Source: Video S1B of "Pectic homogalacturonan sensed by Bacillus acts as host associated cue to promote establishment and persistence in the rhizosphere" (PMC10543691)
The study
The authors ask how the root-associated bacterium B. velezensis responds to homogalacturonan (HG), the backbone of plant pectin, by growing it with or without HG and examining its behaviour, gene expression and metabolites.

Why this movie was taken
It is one of a pair comparing wild-type strain GA1 in control medium and in medium with 0.1% (m/v) HG, at 7 h after inoculation, in a microplate under biofilm assay conditions (root exudate-mimicking medium, 30°C, no shaking). The paper's text and its video captions disagree on which video is which, so the treatment here is uncertain; the control medium is more likely. Single bright-field panel, inverted microscope, ×20 objective, 20 ms exposure; no stain or fluorescent marker, so grey levels only reflect how cells transmit and scatter light and their focus. Scale bar 10 µm. No clock is printed and the frame interval is not given.

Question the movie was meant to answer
How are the bacterial cells arranged at this stage of culture, and do they move?

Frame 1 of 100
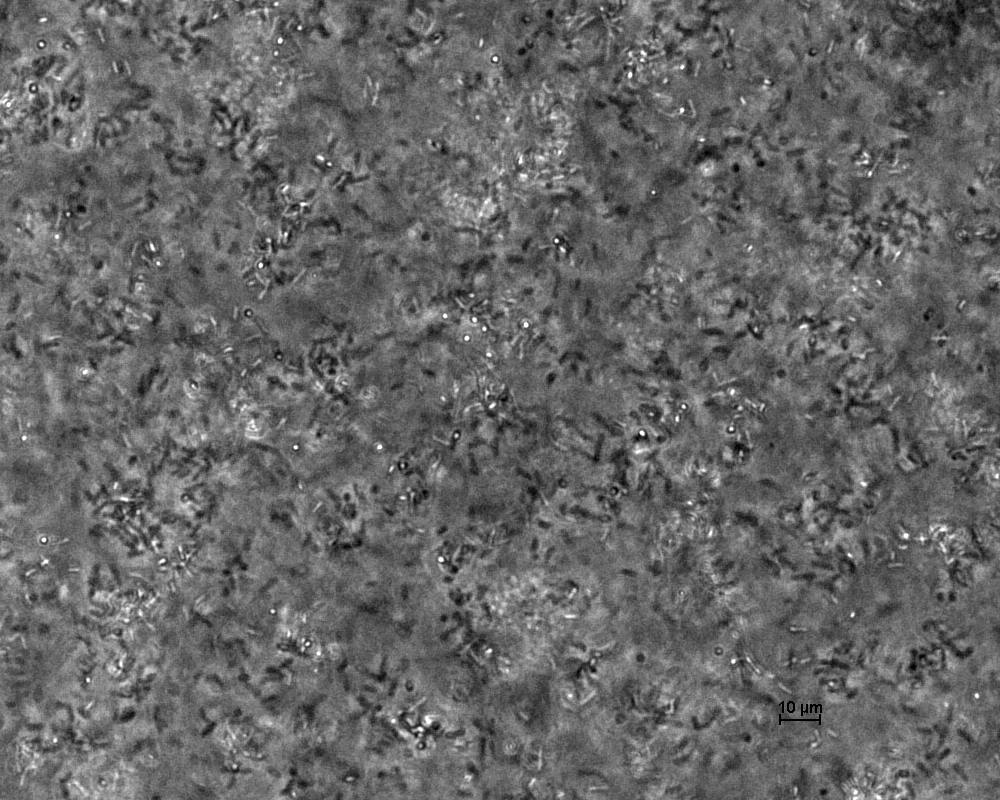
The culture is a dense, unlabelled population of *Bacillus velezensis* GA1, a Gram-positive soil and root bacterium, 7 h into static growth in root exudate-mimicking medium. In this species and its close relative *B. subtilis*, single rods swim with flagella distributed over the cell body. As a biofilm begins, many cells repress flagellar genes, stay joined as chains and secrete exopolysaccharide and amyloid-like protein fibres that hold them together. The experiment asks whether homogalacturonan, a cue of plant pectin, shifts this balance between free and collective life; the accounts of the two videos disagree, so which treatment this well received is uncertain.

At this moment the cells are numerous but only loosely organised. Most are short rods of roughly 2–4 µm, single or in pairs, pointing in all directions, with no long parallel chains evident; near the scale bar a few rods lie end to end in one short row of about 15 µm. Cells gather in open, patchy groups some 10–25 µm across, separated by sparser areas that still hold scattered rods. Cells switch between dark and bright with depth, so the population occupies several layers; the round bright spots are probably rods seen end-on, though spores or debris cannot be excluded. Matrix would be invisible here, so these groups could be early aggregates or chance crowding. One frame cannot show swimming; the following frames will test whether the clusters hold while free cells move.

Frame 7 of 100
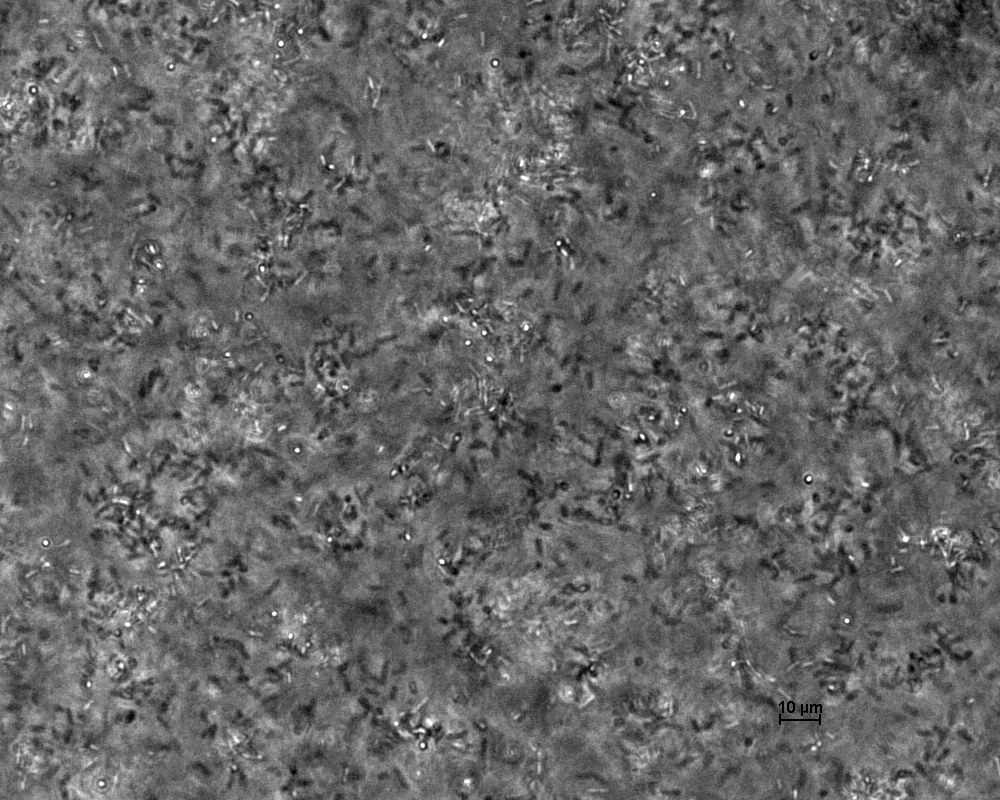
The culture now separates into two behaviours: cells held in the groups stay put, while free cells between them change place or leave the focal plane. The main clusters keep their outlines and many of their individual rods over these six intervals, whereas several isolated cells in the gaps have gone and others have appeared. Free cells provide an internal comparison, so this stability weakens the idea that the groups are only momentary crowding. Their cells are probably held by young matrix, cell-to-cell contacts or attachment to the well, none of which is visible here.

Some round bright cells also stay fixed, and one entered a sparse area partway through and then remained there, as a rod standing end-on against a surface might. One free rod can be followed: below the rosette of splayed rods on the ring-like group, it glides about 5 µm, roughly along its own long axis and at about 1 µm per frame, until its end meets another rod. Flagellar swimming would move a rod this way, but with no known frame interval, Brownian motion or flow remains possible. I see no clear cluster growth or dispersal.

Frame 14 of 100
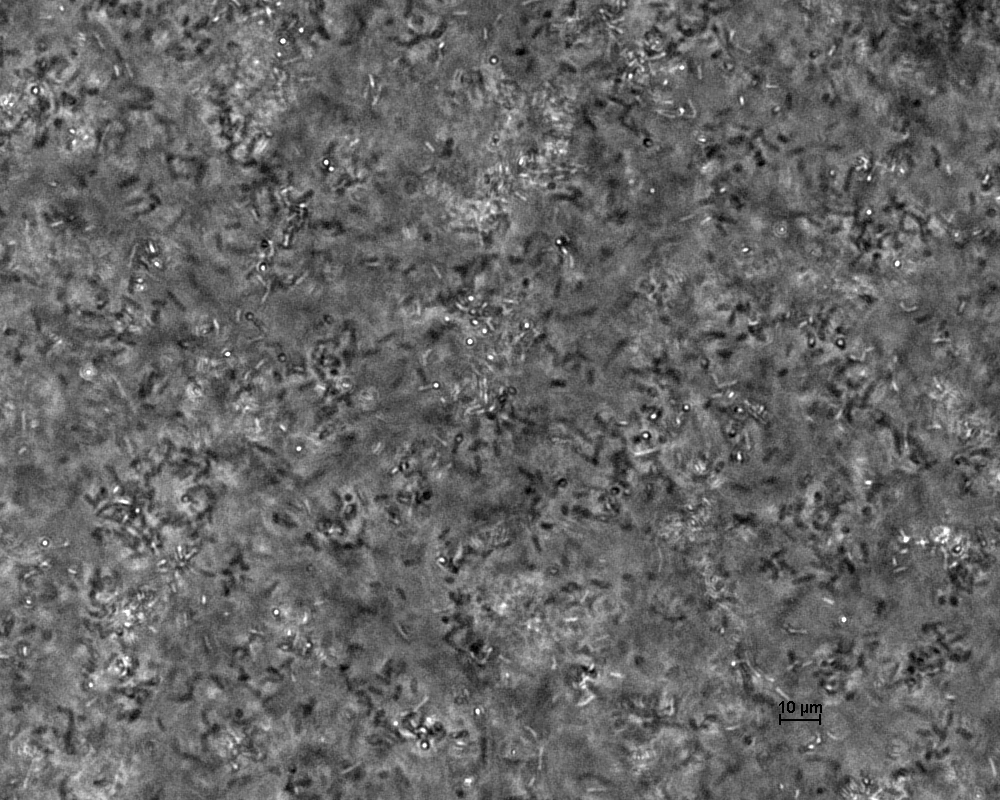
The two behaviours persist: clustered cells remain anchored while the free population keeps exchanging. The large ring-like group still holds many of the same rods, including a small rosette joined at one end on its lower edge, a contact geometry that chance crowding would not preserve for long. Anchoring is not rigid, though. Several isolated round cells stay at their sites but shift by about half to one micrometre in differing directions, as expected of cells tethered at a pole and jostled by Brownian motion or neighbours' flagellar flow; focus change could contribute.

Other round cells are not fixed: one on the side away from the ring has gone, and new ones have appeared in sparse areas. This favours live rods seen end-on, reversibly attached or tumbling through the focal plane, over debris for at least some of them. Late in the interval a short free rod far from the ring moves about 3 µm in three frames and points a new way almost every frame, and the two rods that met below the rosette fold and turn against each other. Free cells are therefore mobile in their own right; swimming with frequent turns is probable, though Brownian tumbling of so short a rod could look similar. No cluster clearly grows, merges or breaks up.

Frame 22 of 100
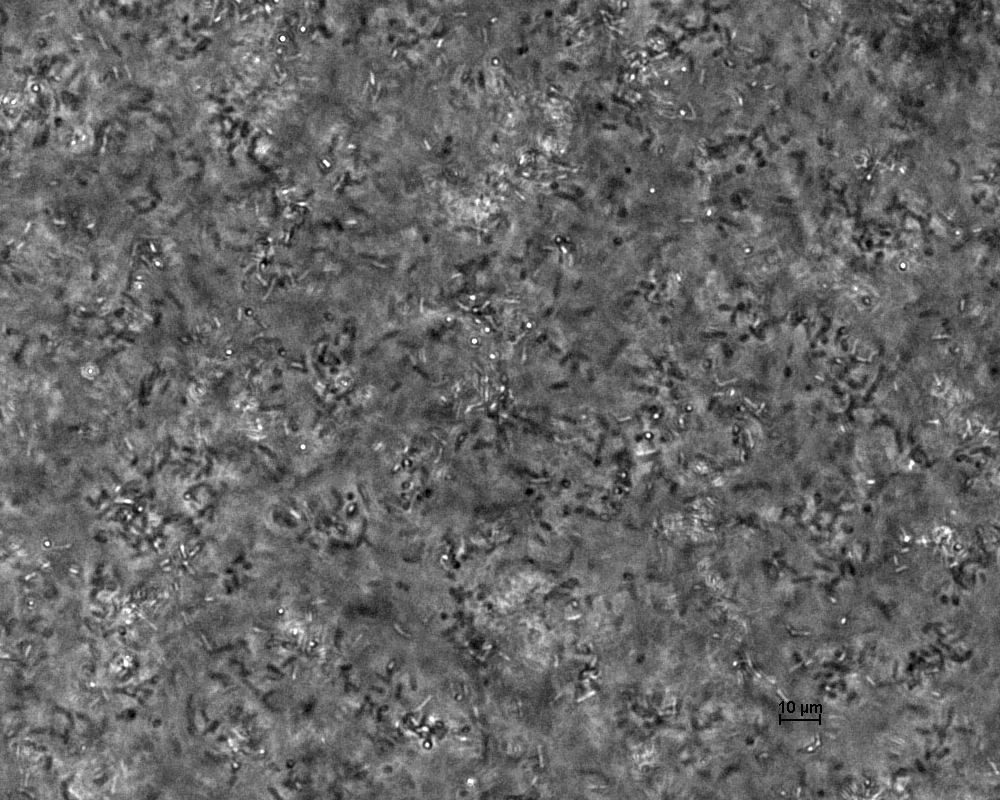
The groups behave as lightly anchored assemblies within a population that keeps exchanging around them. The ring-like group and the rosette on its edge keep the same arrangement of rods throughout, so contacts between these cells have now outlasted many rounds of turnover among free neighbours. Matrix, pole-to-pole adhesion or attachment to the well could each hold them.

Held cells shift by about 0.3 µm toward the same side, but the ring shifts with them, so a slight movement of the stage explains it better than flow. What remains is about 0.6 µm of movement in differing directions, shared only by close neighbours, as expected of flexibly tethered cells.

The short free rod far from the ring travels about 7 µm further, turning as it goes, while the bent rod near it stays put. Motion this different in neighbouring cells argues against a common current and makes swimming or free tumbling more likely.

Near the rosette, a smaller group shows more rods splayed around its centre from about midway. This could be recruitment, but anchored rods entering focus would look the same. Two round cells elsewhere have left the focal plane, so not all are firmly attached.

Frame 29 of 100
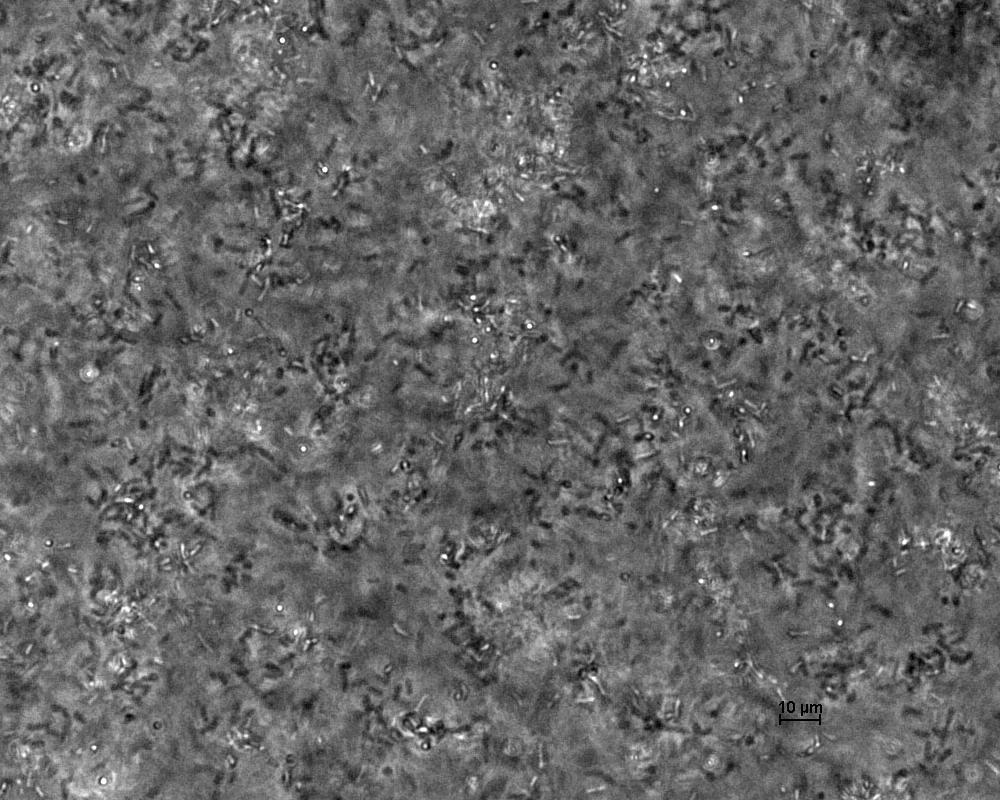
The anchored groups persist while their individual members pivot, so attachment looks flexible rather than a rigid embedding. In a cluster beside the centre, one cell goes from a round spot to a short oblong early in the interval and stays at its site. An isolated cell far from it makes the reverse change, from oblong to round. Both fit live rods tilting about one held end, which strengthens the end-on reading over spores or debris for these cells, although focus could mimic part of it.

The line of round cells near the centre barely moved, while other cells shifted up to about 1–2 µm in differing directions, as local jostling would produce. In the short row of rods near the scale bar, the last rod has been swinging about the joint with its neighbour without losing contact, so these cells seem linked end to end by a flexible joint.

Exchange goes on in the gaps. One round cell appeared and was gone within a few frames, while another arrived nearby and remained in place, so dwell times vary, probably with adhesion. No group clearly grew or dispersed.

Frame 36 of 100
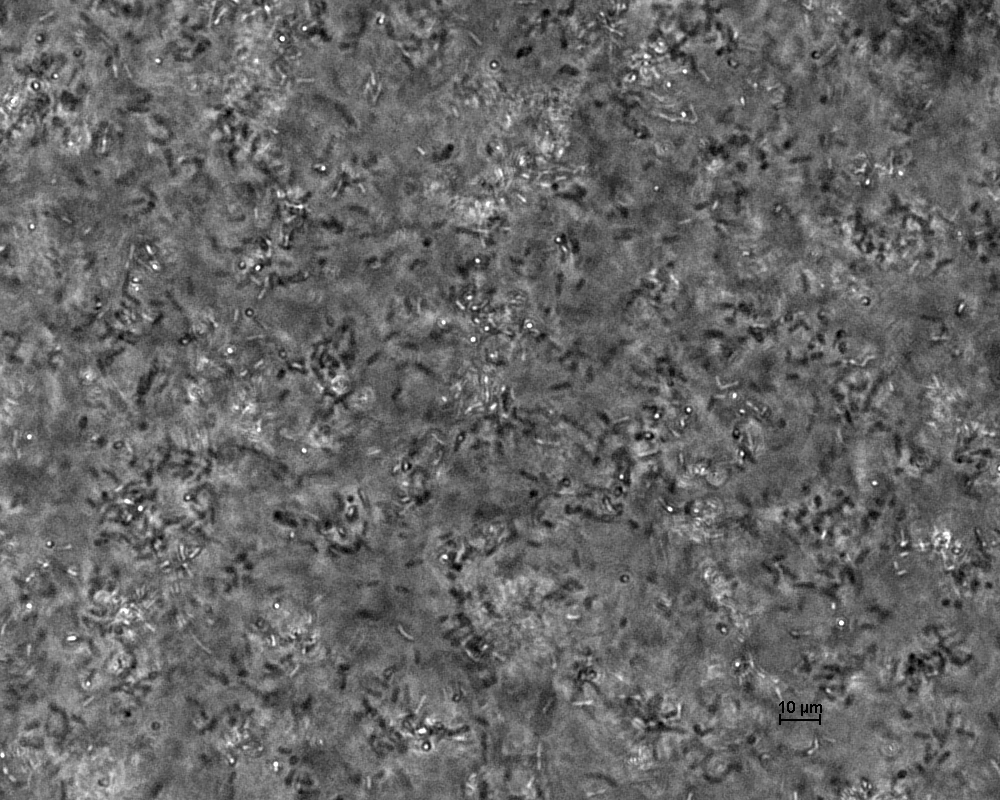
The anchored groups go on holding while single cells join or tilt within them. The ring-like group and its rosette keep their arrangement, and so does a crossed pair of rods below a compact cluster left of centre, so slow remodelling is still confined to individual cells.

Beside that crossed pair, a round cell comes into view early in the interval and is still there at the end, and its oblong neighbour turns into a bright round spot. The first could be capture of a live cell by one pole; the second is more probably a resident rod rising on its attachment. Focus change remains possible for both, so I would not call this growth.

At the upper end of the line of round cells near the centre, a resident cell brightens and then dims without leaving its site, so a change in depth or tilt can look like an arrival. Elsewhere several round cells have left the focal plane. Arrival and departure still roughly balance, and swimming by the free cells is likely but unproven.

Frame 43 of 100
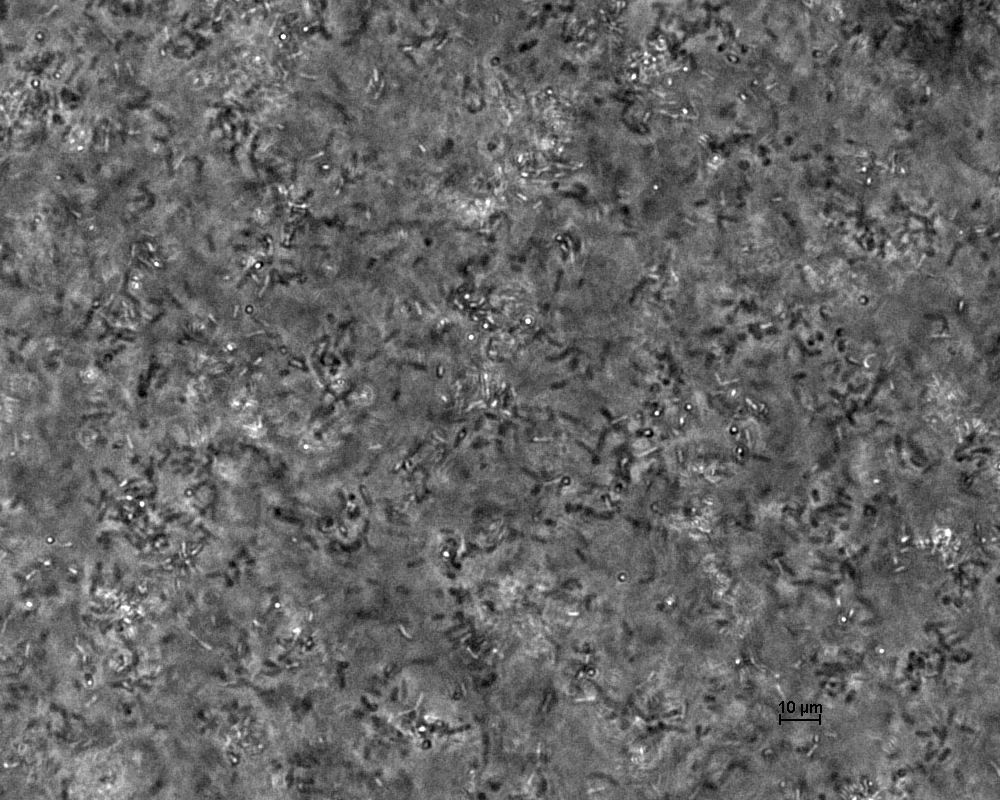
The anchored groups hold again, and some round cells that seem to vanish are in fact tilting at their sites. The ring-like group and its rosette keep the same arrangement, which supports lasting contacts between these rods. The round cell at the far edge, well above the ring's level, is a bright spot for most of the interval and then becomes a faint, flat streak at the same place. A live rod that stands on one pole and then lies down would do this, whereas detachment would leave the site empty. Near the centre, the main cells of the round-cell line are all still in place, although one or two are dimmer.

Isolated cells still come and go elsewhere, so exchange runs both ways, but loss of a bright spot alone cannot be counted as loss of a cell.

Many cells shift by about 0.6 µm the same way, and the ring shifts with them, so slight stage drift explains it.

A loose patch above the ring shows more bright cells late on, probably cells rising or tilting into focus; sustained growth is not shown.

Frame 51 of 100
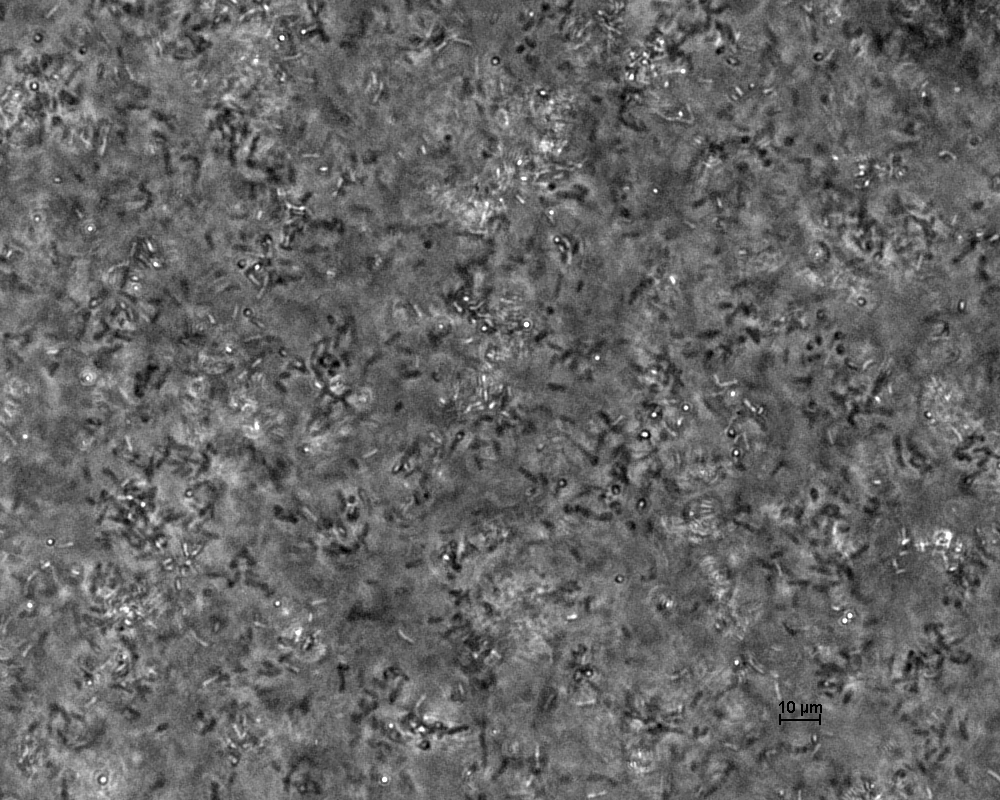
The anchored groups still hold while single cells in and around them tilt or move past. The ring-like group and its rosette keep the same rods, and the crossed rods hold their arrangement too. Some cells outside the clusters are just as stable: a few isolated rods lying flat in the gaps beyond the rosette stay at the same site and angle. Anchoring therefore does not always need a group, so at least some cells are probably stuck to the well along their length, although unseen matrix could also hold them.

Two round cells now show tilting frame by frame. The lowest member of the round-cell line near the centre lengthens from a spot to a slanted short rod without leaving its site, while the streak at the far edge goes back to a bright spot. Rods pivoting on one held pole explain both changes; loss and capture do not.

Free cells still move among them. Below the ring-like group a rod comes in toward a held round cell, shows as a bright spot a few micrometres from it and then shifts along its side. It came from outside, so this is a passing contact or early capture, not division. No group clearly grows.

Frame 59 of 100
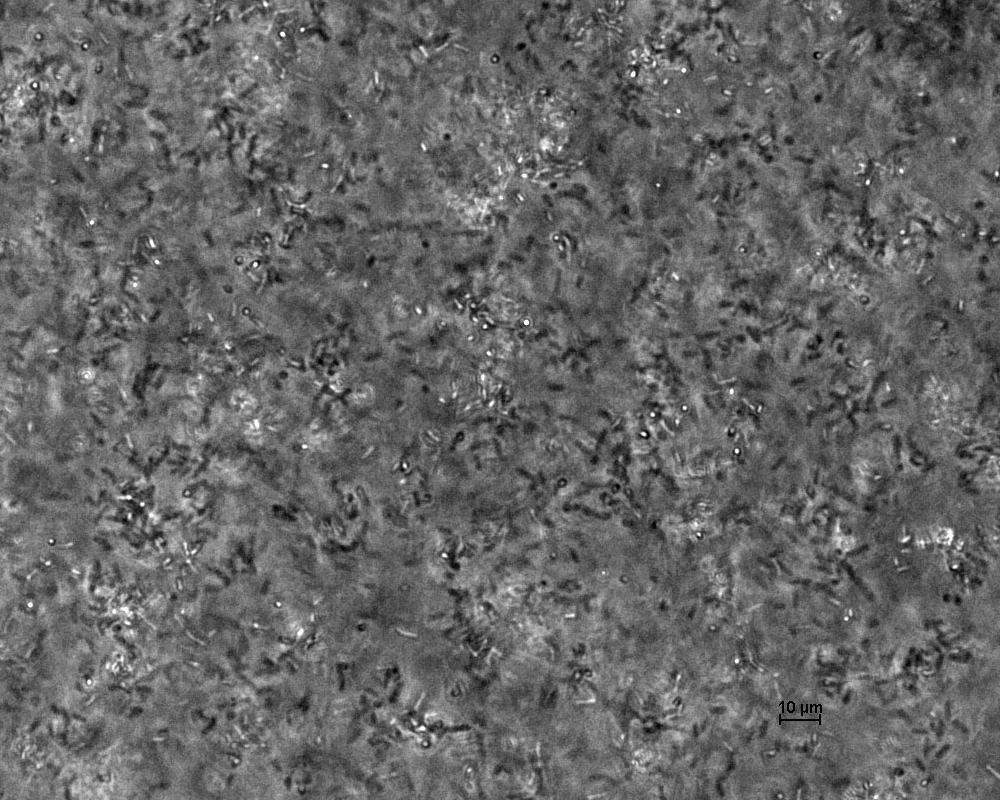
The anchored groups still hold while weakly held neighbours leave and others take their place. The ring-like group, its rosette and the crossed rods keep their arrangement, and the three brightest cells of the round-cell line stay at their sites. In the open areas below the rosette, two round cells that sat well apart have left the focal plane, whereas new bright cells appear in sparse areas above and near the centre.

The rod that had come alongside the held round cell below the ring-like group moves on, and the round cell stays without it, so that contact was brief. The far-edge cell tilts once more: its spot lengthens into an oblong while it shifts a little, so a tethered rod can swing repeatedly about its held end.

Tilting also shows inside a group beside the ring: stacked round cells early on give way to oblong outlines at the same site, as expected of rods pivoting on a held end. Below the rosette, a cluster brightens partway through, more probably from cells tilting or rising into focus than from recruitment. No group clearly grows or disperses.

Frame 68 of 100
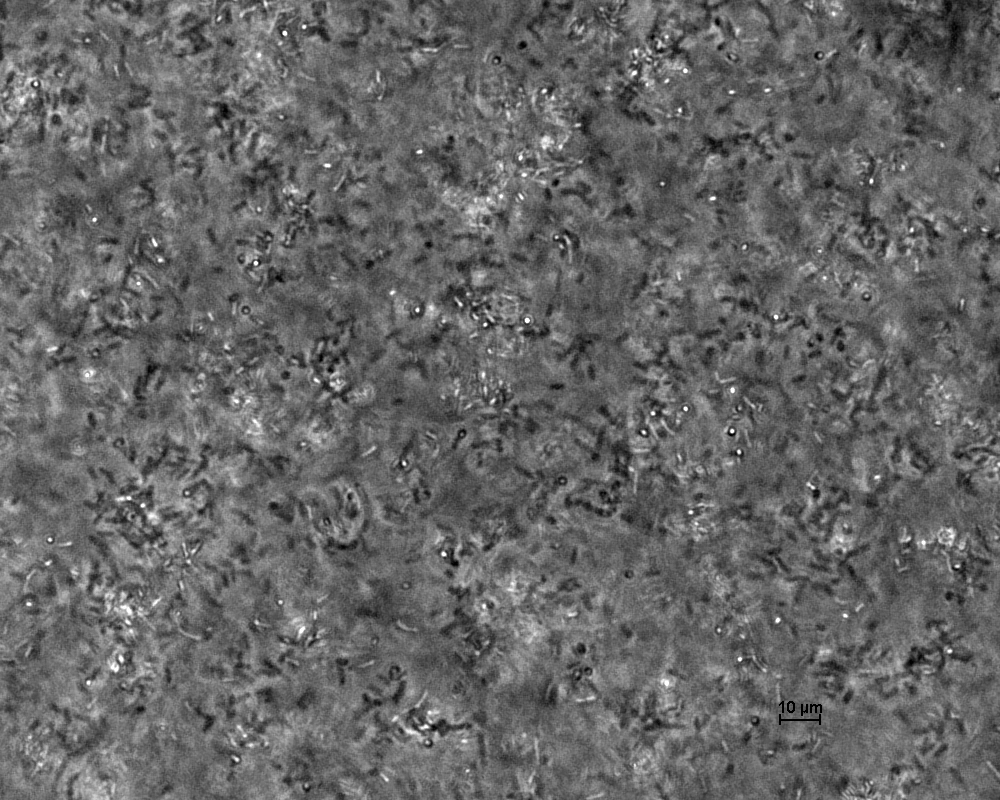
The anchored cells keep their places while rods within them pivot or shift in depth, so attachment still looks lasting but flexible. The splayed rosette and the crossed rods hold their geometry, and several flat, isolated rods keep their site and angle. In an oval group between the rosette and the centre, curved outlines become clearer step by step and a round cell shows inside by the end. That is probably rods tilting or settling into focus around a held group; defocused cells just above it could add to the outline, so I would not call it recruitment.

Near the centre, a bright oblong cell is replaced by a round one at almost the same site, consistent with a rod tilting end-on or with exchange. A patch beside the fixed round cells also gains bright cells.

Elsewhere in the gaps, round cells both fade and appear, so weak attachment may still turn over, although tilting can cause some of these changes. Net biofilm growth is not evident.

